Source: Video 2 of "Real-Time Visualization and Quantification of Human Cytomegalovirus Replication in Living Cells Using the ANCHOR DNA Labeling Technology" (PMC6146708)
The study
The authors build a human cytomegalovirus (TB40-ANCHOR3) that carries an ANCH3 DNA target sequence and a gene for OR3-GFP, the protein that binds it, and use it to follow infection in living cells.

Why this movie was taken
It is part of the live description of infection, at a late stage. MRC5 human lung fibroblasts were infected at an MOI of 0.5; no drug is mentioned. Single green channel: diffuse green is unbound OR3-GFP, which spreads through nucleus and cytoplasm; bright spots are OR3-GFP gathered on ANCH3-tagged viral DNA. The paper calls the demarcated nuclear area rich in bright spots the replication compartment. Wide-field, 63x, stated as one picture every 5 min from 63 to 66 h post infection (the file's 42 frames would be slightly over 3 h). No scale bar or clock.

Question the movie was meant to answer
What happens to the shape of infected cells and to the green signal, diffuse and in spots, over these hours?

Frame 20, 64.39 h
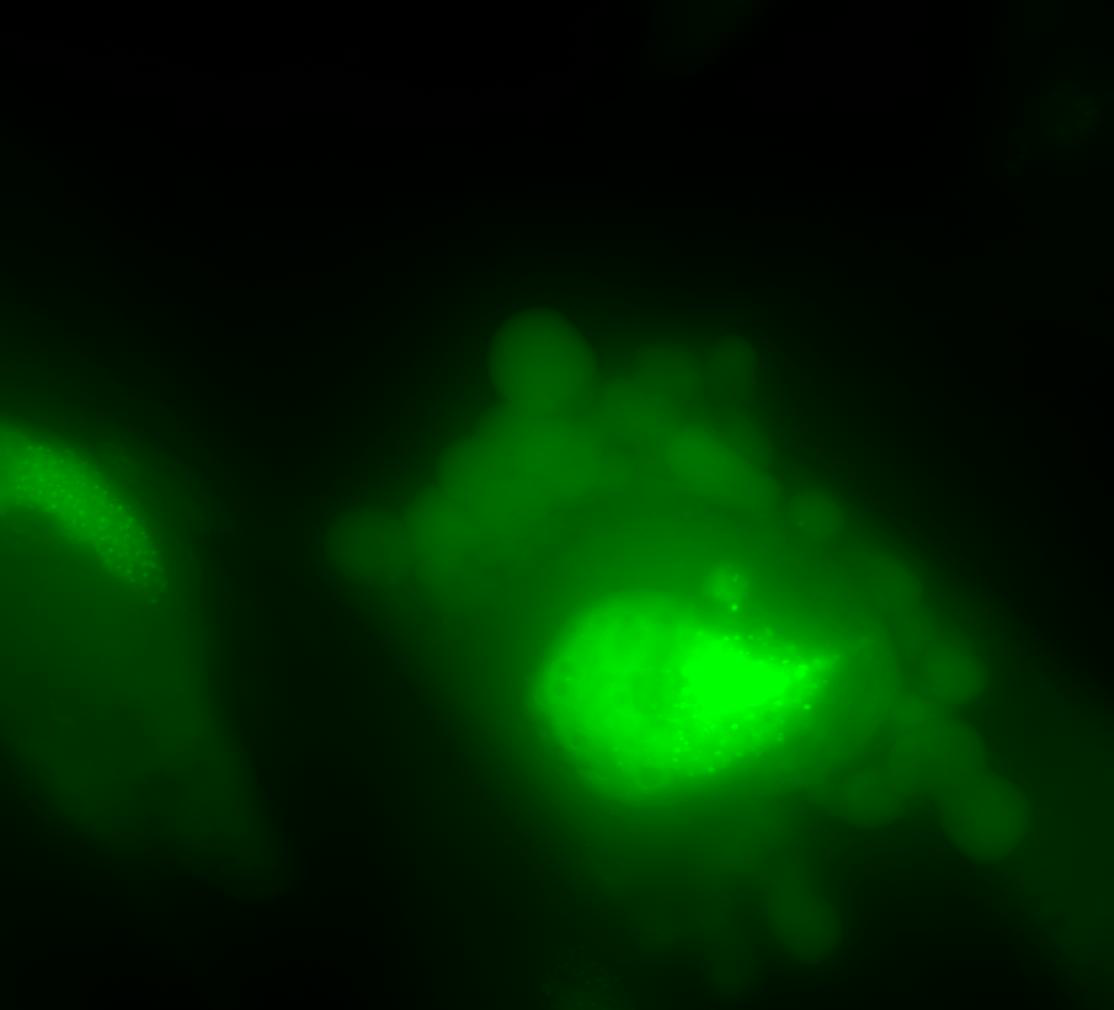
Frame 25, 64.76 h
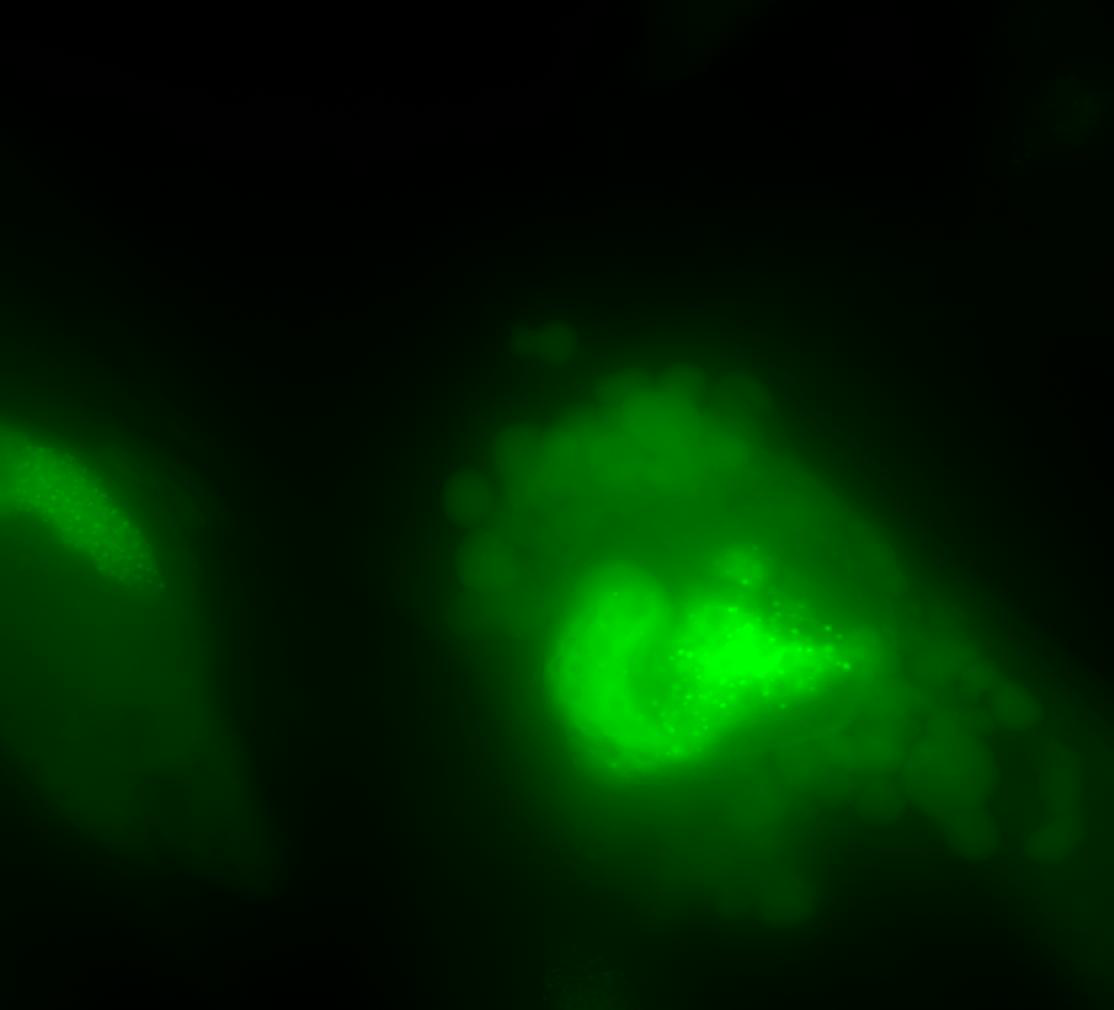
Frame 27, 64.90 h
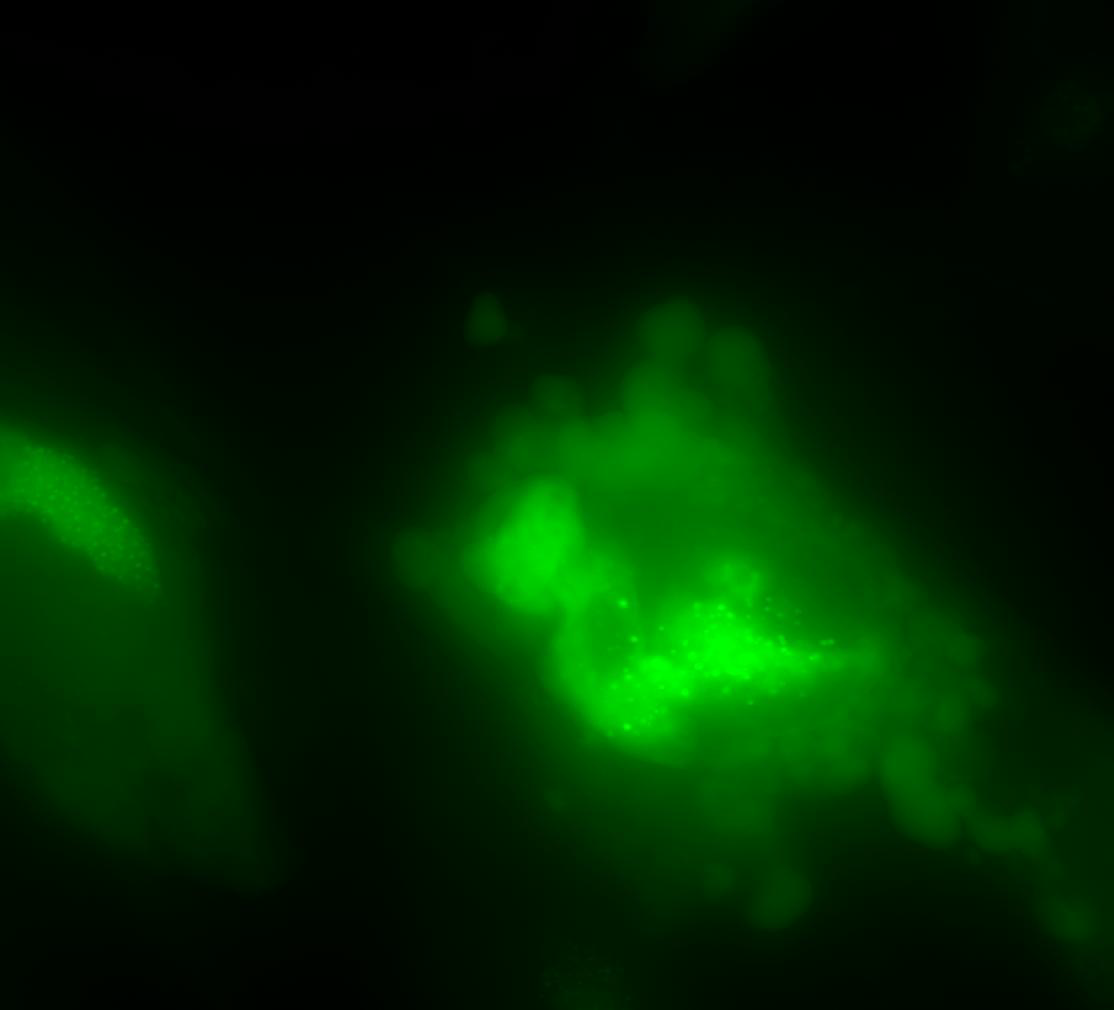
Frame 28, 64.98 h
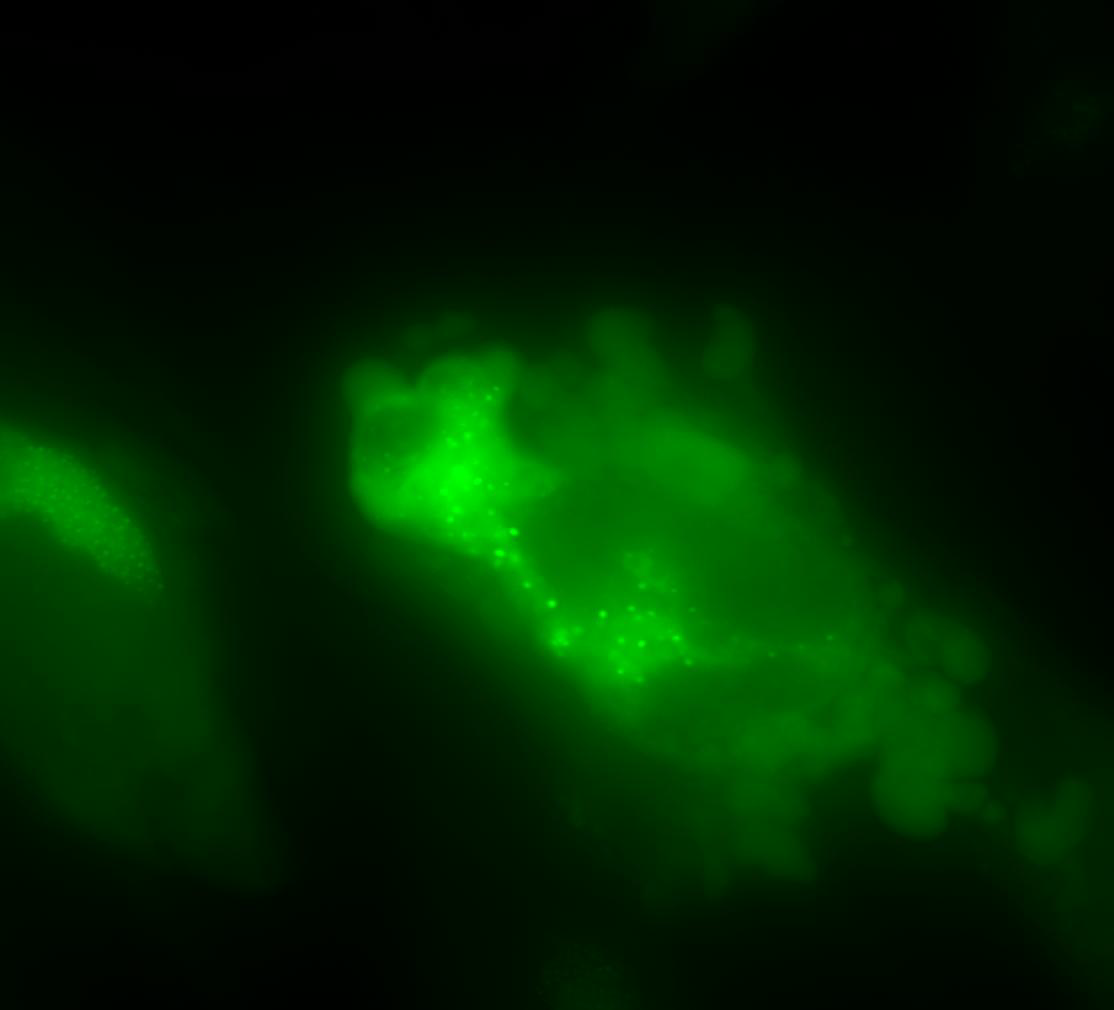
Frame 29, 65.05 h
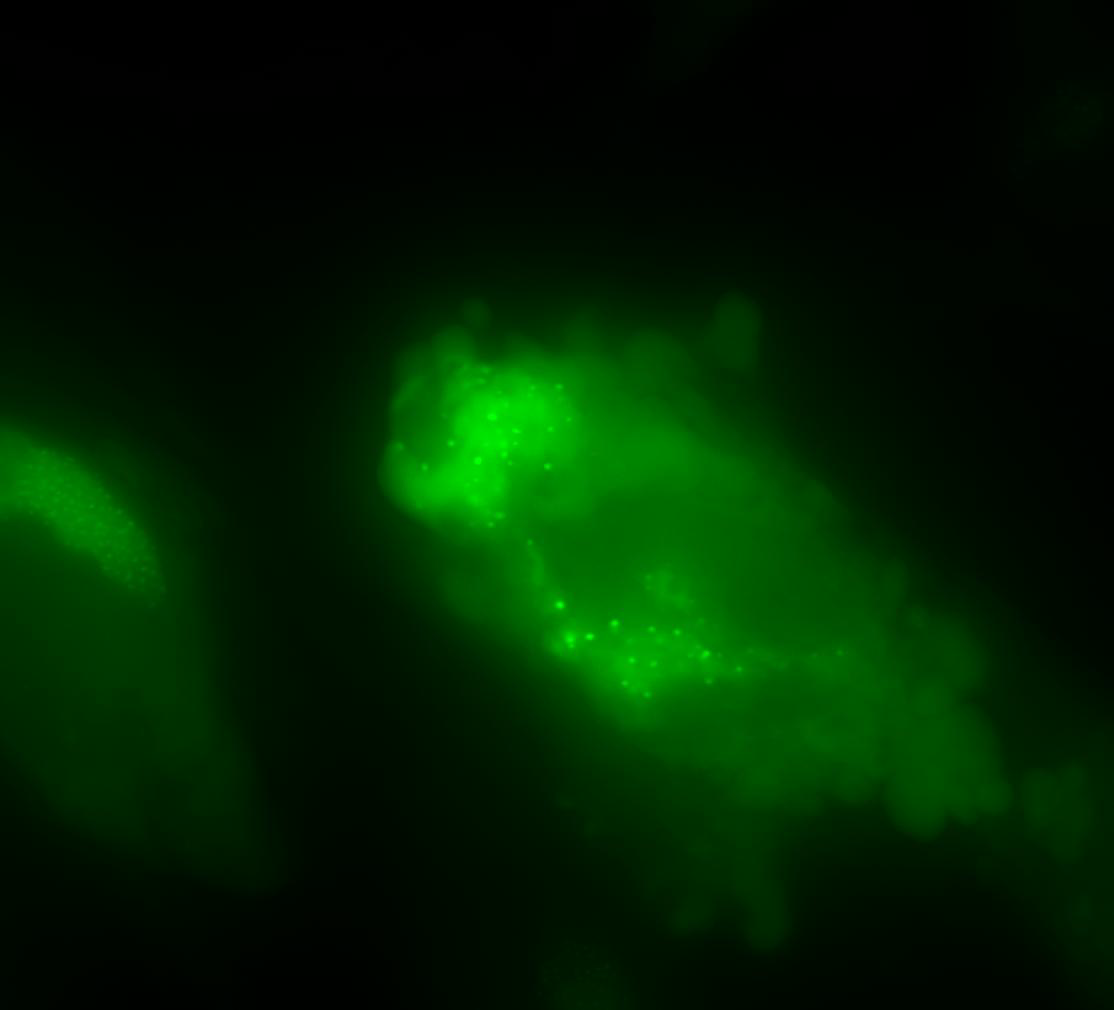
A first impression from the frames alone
In one frame interval the rounded dying cell re-elongates and throws much of its viral-genome-bearing nucleus toward the end that let go first. Frames: from 64.61 to 64.90 h the cell hardly shortens. The smoother lobe then balloons at 64.90 h, and by 64.98 h it is a lobed, spotted mass at the advancing margin, with a file of spots behind it. The body narrows as it lengthens. Established: actomyosin contraction drives apoptotic blebbing and nuclear break-up. Inference: a contraction around the cell's girth may squeeze a pressurised nucleus toward the weakest cortex, much like toothpaste. Lengthening during late collapse is not what simple rounding and lysis predict. If it recurs, it would be a directed route carrying replication-compartment contents into the blebbing margin.

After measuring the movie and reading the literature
Dying infected cell squirts out its nuclear contents
In one fibroblast dying of cytomegalovirus infection, most of the glowing virus-DNA-bearing material in the nucleus shot into one end of the cell within about ten minutes while that end jumped outward and the cell narrowed; a second cell also threw out nuclear material but did not clearly lengthen at that moment, and the cause was not tested.

The cause cannot be tested: no actin, lamin, membrane, depth or inhibitor data exist in these movies. In the only other cell whose length can be followed, nuclear ejection came without simultaneous lengthening. The claim is therefore narrow.

An MRC5 fibroblast late in cytomegalovirus infection, its nucleus filled by two green lobes, detaches at its upper-left end, rounds and blebs. Between frames 27 and 28 that end jumps about 130 px; its next largest change in frames 20-42 is 30-35 px. The long axis grows 99-128 px and the short axis shrinks 44-59 px, beyond any other interval. The share of bright nuclear signal in the upper-left zone rises from 4-7% to 20% in frame 27 and 61% in frame 28, then stays. Total green in the outline is unchanged. The neighbouring nucleus moved one pixel, so the stage did not jump.

Several measurements qualify this. The transfer takes two intervals. Most of the end advances, not only where the jet lands, and the nuclear remnant slides about 90 px (weak match), so recoil or sliding takes part. Bright excess falls 26% while the total holds, so the zone share is not a mass balance. Area rises 6-7%, barely above the noise.

Three MRC5 cells die in view at 5-min steps. Two of three eject bright nuclear material abruptly. In Video 3 the right cell forms a funnel and a bright ball appears in a margin bleb between two frames. Its extent was 299 px in frame 154, 317 in 156, 274 in 160 and about 324 in 170: lengthening with ejection is 1 of 2. Its lower end had withdrawn further, yet material went up: the first-retracted-end rule is 1 of 2. The third cell shows no discrete jet and leaves the frame. Videos 1 and 4 are too slow.

Pressure-driven extrusion during contractile blebbing fits best (about 0.5); the girth squeeze that lengthens the cell is only about 0.2. Recoil of a tethered cell (0.3) cannot be separated from it; tipping in one focal plane (0.15) needs depth data.

The paper reports blebbing, fragmentation and release of fluorescent material, and calls the mechanism poorly understood; Fig. 6 shows intact stages only. The nearest paper opened shows nuclear contents entering blebs through lamina breaks in tumour cells; early herpesvirus infection also makes nuclei bleb DNA. What remains new is the scale and the terminal infected setting, plus a coincident lengthening seen in one cell. Whether the spots are infectious particles is unknown.

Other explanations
1. Elastic recoil or release: loss of an anchor or cortical failure lets the body slide and re-extend up-left, carrying the nucleus. FOR: remnant displaced about 90 px, rear edge back 21-23 px at two thresholds, advance over most of the girth. AGAINST: the lobe bulges one interval before the body moves (frame 27) and travels further than the remnant. Not separable here from a squeeze. Probability 0.3.
2. Tipping, rolling or refocusing of a tall cell in wide-field. FOR: single plane; area up 6-7%; more spots come into focus; bright excess down 26%. AGAINST: outline total unchanged; one part of the nucleus leaves another through a neck. Needs z data, none exist. Probability 0.15.
3. Stage jump, splice or flicker: excluded (neighbour moves 1 px; flicker corrected). Probability <0.02.
4. Osmotic swelling and lysis alone: would give ballooning and loss of green, but the cell narrows and the total is kept. Probability 0.05.

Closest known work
NEAREST: PMC3206950 (opened in passages): time-lapse of membrane blebbing coupled to nuclear budding through lamina breaks with a chromatin stalk; hydrostatic pressure proposed. Same: nuclear contents enter a bleb through a neck. Differs: non-apoptotic, uninfected COLO 320DM tumour cells, small buds. LEFT AS NEW: the scale (most bright nuclear material), the terminal CMV setting with labelled viral DNA, and the coincident cell lengthening, the last in one cell only.
PMC13506004 (opened in passages): herpesvirus entry, HCMV included, makes nuclei bleb DNA to the cytoplasm; for HSV-1, actin drugs reduce it. Differs: 1-3 h after infection, small nuclear DNA blebs.
PMC2528007 (opened in passages): terminal HCMV death by caspase-independent fragmentation and nuclear collapse, debris lacking DNA stain; no motion followed.
PMC9352052 (opened in passages): bulk HCMV release by multivesicular bodies, not death blebs. PMC6146703 (opened in passages): adenovirus ANCHOR; no lysis jet in passages read.
Not opened, abstract openings only: PMC4490561, PMC7210108. Actomyosin-driven apoptotic nuclear disintegration is recalled from memory; its primary paper was not found in the open collection, so it is a lead only.

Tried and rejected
Stage jump (neighbour still). Flicker (normalised). Saturation as cause (few hundred px). Plain end-to-end length as main measure (bleb noise up to about 75 px). 'One frame interval' (two). Lengthening as only the nuclear bulge (most of the end advances). 'First-retracted end' as a rule (second cell against). Simultaneous re-elongation as a repeat (second cell against). Spot tracking across 27->28 not attempted. Needed but impossible here: z-stacks or volume, actin/myosin/lamin/membrane markers, inhibitors, faster frames, more cells. Searches for pole-directed nuclear jets in dying infected cells found none.

